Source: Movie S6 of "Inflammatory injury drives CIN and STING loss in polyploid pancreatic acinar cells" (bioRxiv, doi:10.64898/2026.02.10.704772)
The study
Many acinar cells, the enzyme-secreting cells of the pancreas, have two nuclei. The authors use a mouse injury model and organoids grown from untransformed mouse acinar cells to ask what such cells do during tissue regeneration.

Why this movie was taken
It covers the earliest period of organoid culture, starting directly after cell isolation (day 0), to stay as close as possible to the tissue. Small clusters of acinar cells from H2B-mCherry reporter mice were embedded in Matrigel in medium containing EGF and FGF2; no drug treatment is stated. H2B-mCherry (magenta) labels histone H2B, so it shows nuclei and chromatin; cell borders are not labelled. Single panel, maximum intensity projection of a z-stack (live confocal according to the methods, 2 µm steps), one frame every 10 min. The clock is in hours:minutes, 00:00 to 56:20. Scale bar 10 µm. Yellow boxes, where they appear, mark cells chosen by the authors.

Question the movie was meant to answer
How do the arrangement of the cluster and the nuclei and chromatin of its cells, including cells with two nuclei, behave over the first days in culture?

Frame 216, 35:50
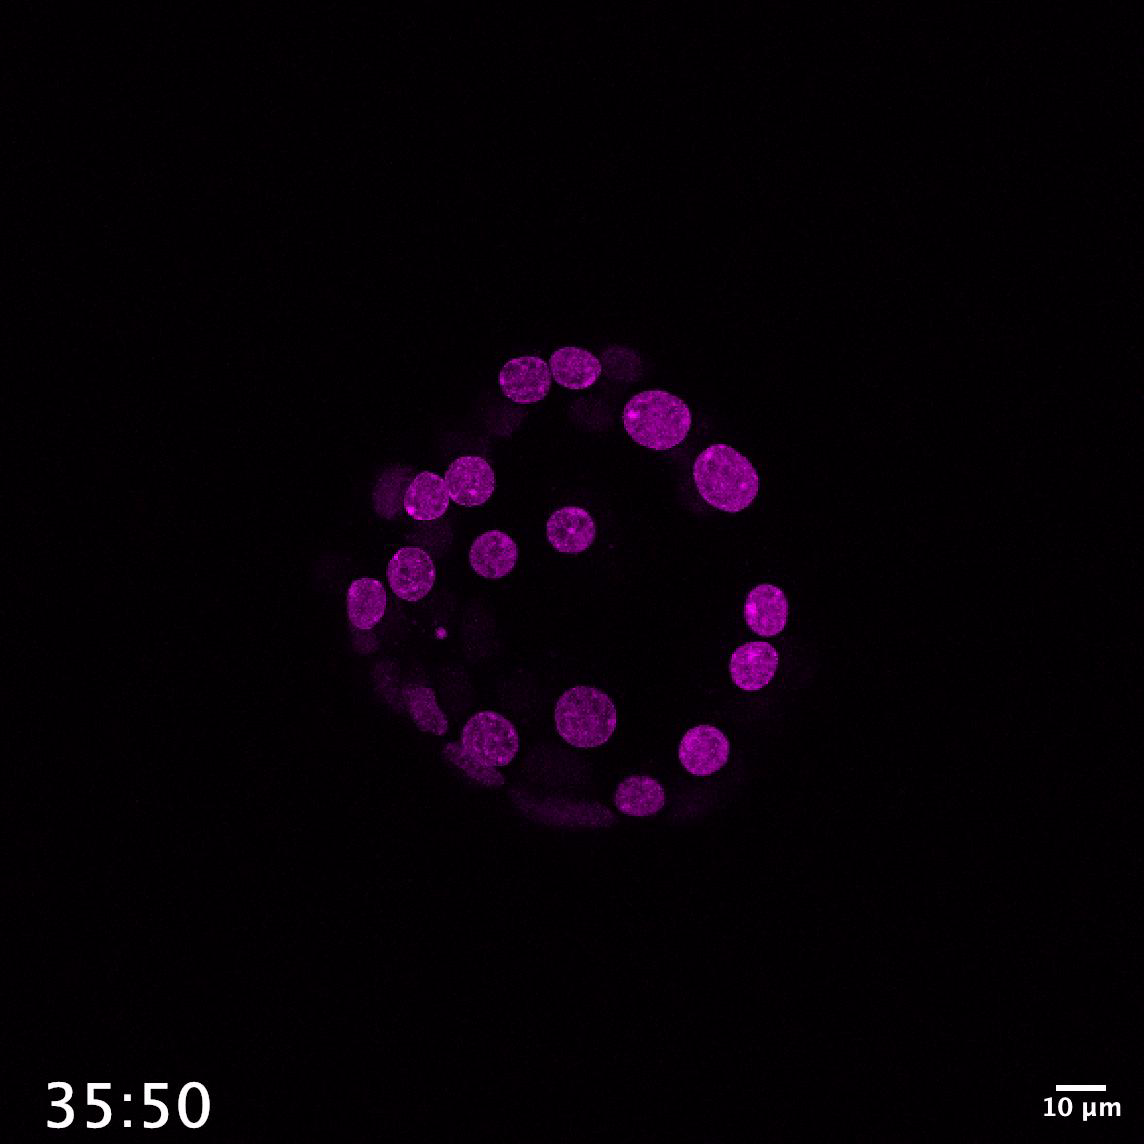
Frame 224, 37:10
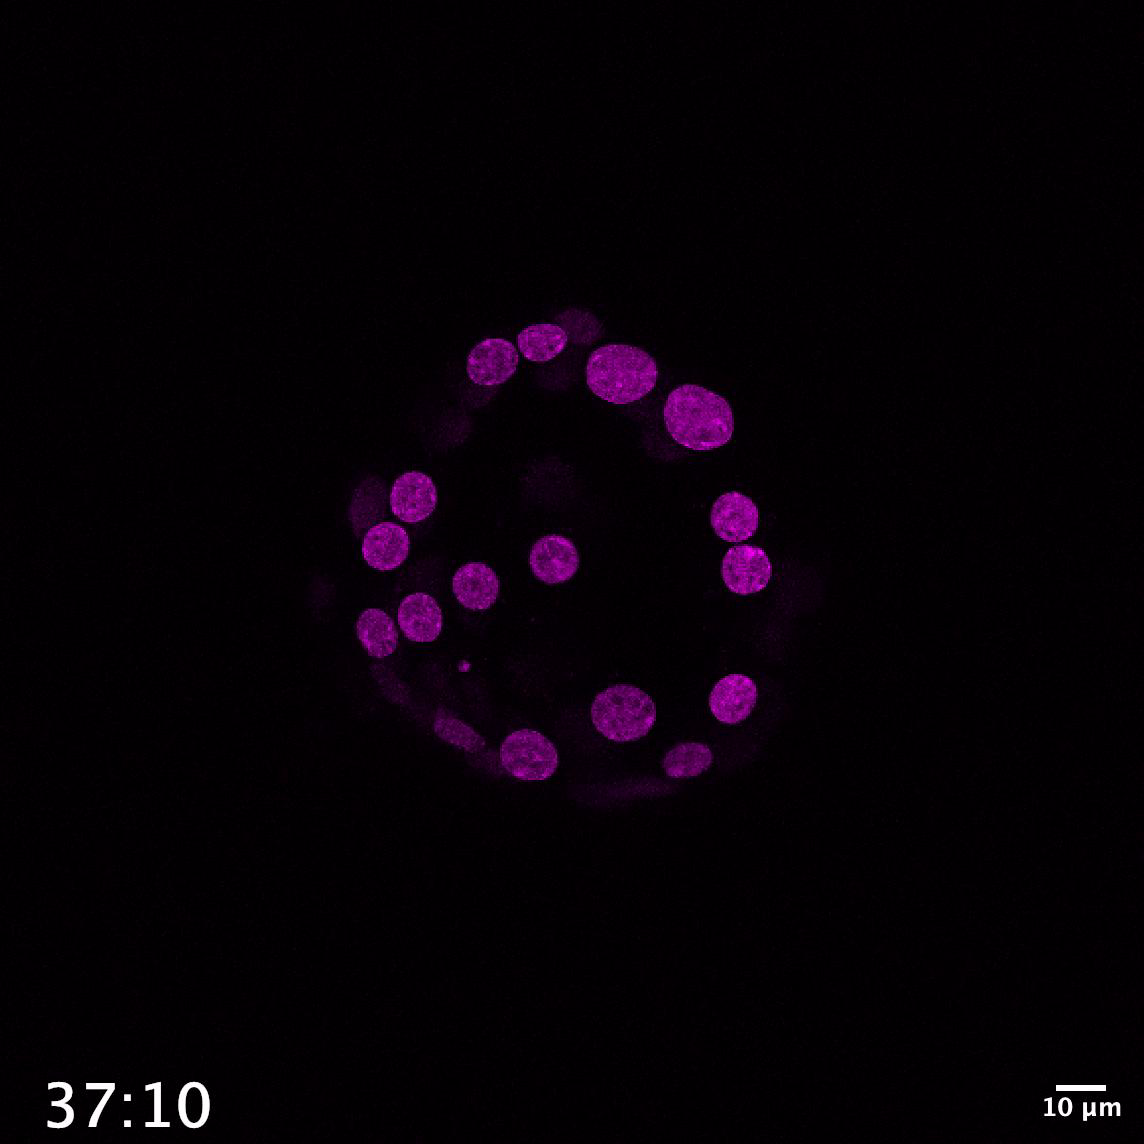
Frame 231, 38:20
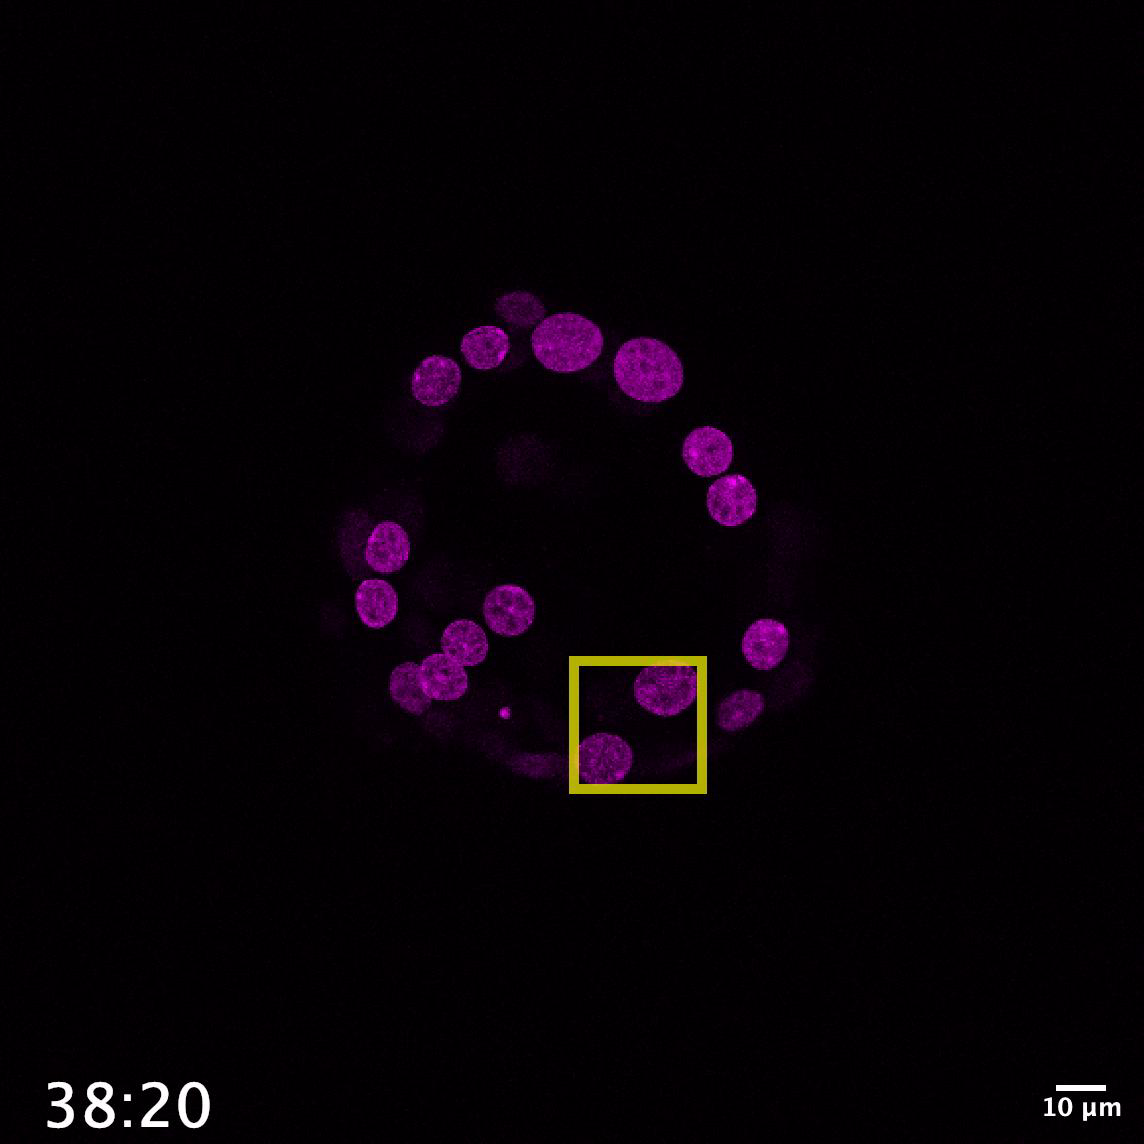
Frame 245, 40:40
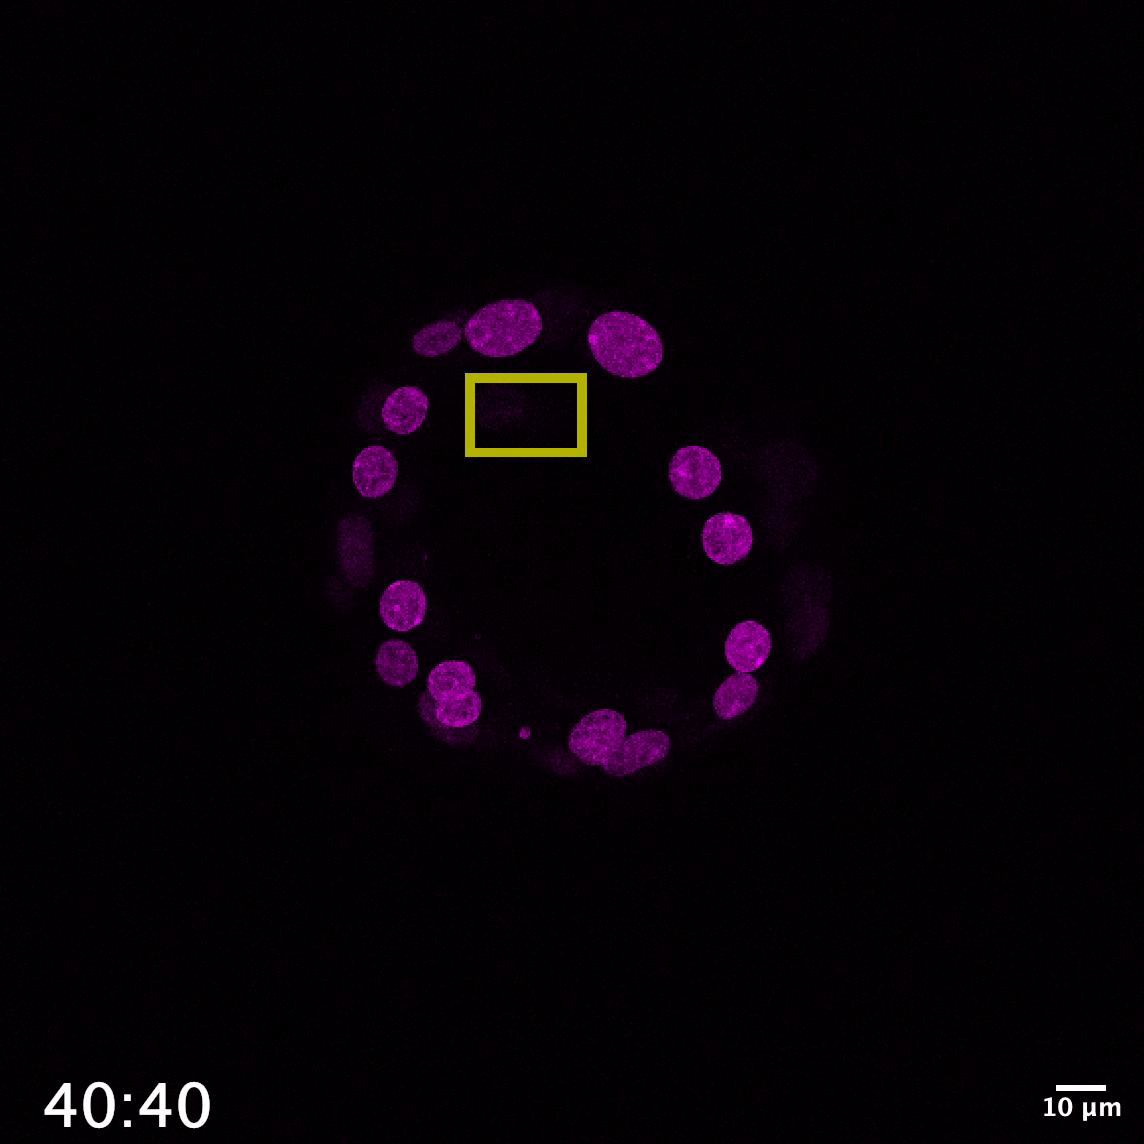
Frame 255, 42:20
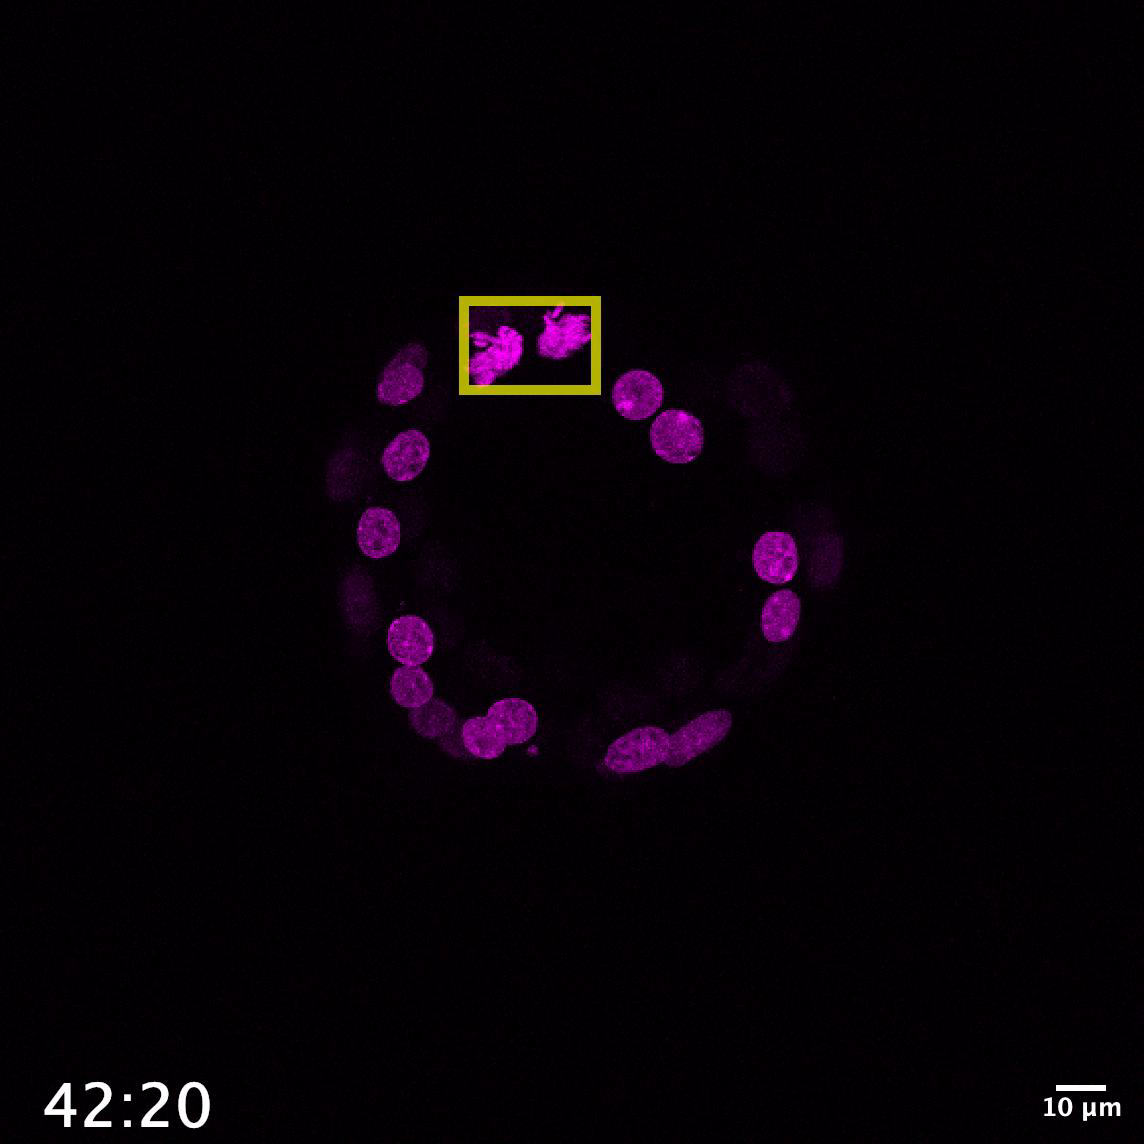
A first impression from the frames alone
Binucleate cells pool both nuclei into one bipolar mitosis and leave two single-nucleus daughters. Frames: in four separate pairs both nuclei condense within one 10 min step of each other, merge into one figure (39:30, 41:20-41:30, 42:40, 43:40), and split into two masses rather than four. Established: a shared cytoplasm can synchronise mitotic entry, and clustered centrosomes can give a bipolar spindle. Inference: these cells resolve binuclearity into mononucleate daughters with pooled DNA. Repetition in one small cyst, apparently without added drug, suggests a regular route rather than an accident. The two pairs on faint faces are less well resolved.

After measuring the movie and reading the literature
Two-nucleus pancreas cells divide as one
In at least three of four nucleus pairs in one cyst, both nuclei condense together, merge and separate into two chromosome masses, as the authors already report in this paper.

What cannot be tested comes first. This movie labels chromatin only and is a maximum projection, so spindle poles, cell borders and DNA content are out of reach. 'Bipolar', 'pooled DNA' and 'two mononucleate cells' are inferences here.

What is seen holds up. In 3 of 4 pairs in this one cyst, both nuclei condense together, merge and separate into two masses; the fourth pair is probable. At the bottom, both nuclei are condensed by 38:50. Their centres, 20.6 µm apart at frame 230, close to 7.9 µm at frame 237; at 39:30 there is one mass and at 39:40 two. The two largest nuclei, at the top, repeat this between 42:20 and 42:50, and an unboxed flank pair does so between 43:30 and 43:50. In the dim boxed pair, at 41:00-41:40, the second daughter is barely detectable. Two cells dividing side by side should keep two plates and make four masses, which is not seen.

Several observations cut against a clean two-cell outcome. Fragments or strands lie between the daughters in 3 of 4 pairs. The bottom daughters touch again at frames 242-244 before reaching 16.0 µm at frame 275. One daughter is lost in depth in 2 of 4 pairs. The paper reports that such errors can end in furrow regression. Nor is a two-way split the rule: S1 and S4 show it, S2 and S8 show three-way division, and S3 was unclear in my sample. The first reader's 'regular route' is acceptable only as one of several routes.

None of this is new. The paper states that both nuclei condense into a single metaphase plate and give rise to two mononucleated cells, shows it in Figure 1E and times it in Figure 1F. Figure 2 treats bipolar against multipolar outcome. Figure 3A uses divisions from this very movie as segregation errors. The nearest independent paper opened shows bipolar and multipolar first divisions of induced binucleate cell lines; the hepatocyte review states the same principle for liver.

One caution: the fifth boxed division, at about 47 h and also in Figure 3A, shows only one nucleus entering mitosis in this projection. A second nucleus hidden in depth cannot be excluded.

Verdict: a correct observation, an interpretation only partly demonstrated by this movie, and already reported by the authors.

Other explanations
Two neighbouring mononucleate cells dividing side by side: against it, both nuclei converge into one mass and only two masses follow; 0.03. Four daughters, two hidden in depth: daughters do leave focus, but both bottom daughters re-expand to about the area of a pre-mitotic nucleus and no extra nuclei were seen; 0.03 for the bottom pair, about 0.15 for the dim pair. Multipolar division with two poles overlapping: real in this system (S2, S8), no third mass seen in the 3 clear pairs; 0.05. Failed cytokinesis after anaphase, giving a polyploid binucleate cell: not excluded without a membrane label; supported by strands and renewed contact of the bottom daughters, and shown at d5 in Figure S3A; about 0.35. Rivals are not mutually exclusive across pairs.

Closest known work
Nearest: the source preprint (opened), same event, nothing left as new. Nearest independent paper opened: PMC7250578, newly formed tetraploid, binucleate cultured cells imaged live, about 20-30% bipolar anaphases, the rest multipolar; same principle, but drug-induced in cell lines rather than natural acinar cells. PMC8534039 (opened), hepatocyte polyploidy review: extra centrosomes can cluster to mimic a bipolar spindle or give multipolar ones; liver, cites Guidotti 2003 on binuclear hepatocytes (not opened). PMC11287020 (abstract only): centrosome clustering and pseudo-bipolar versus multipolar mitosis after genome doubling.

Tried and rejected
Integrated H2B before and after division as a DNA proxy: not used, because projection, saturation, the box overlay and depth loss make it unreliable. Segmentation of the top pair and its daughters: areas are clipped by the box, so no area claim is made for it. Counting the fifth boxed event (47 h) as binucleated: rejected, only one nucleus visible. Splice or duplicate frames: none found. Tracking the top pair back to frame 1: by eye only, a large adjacent pair throughout. Later separation of the bottom daughters: by eye only.

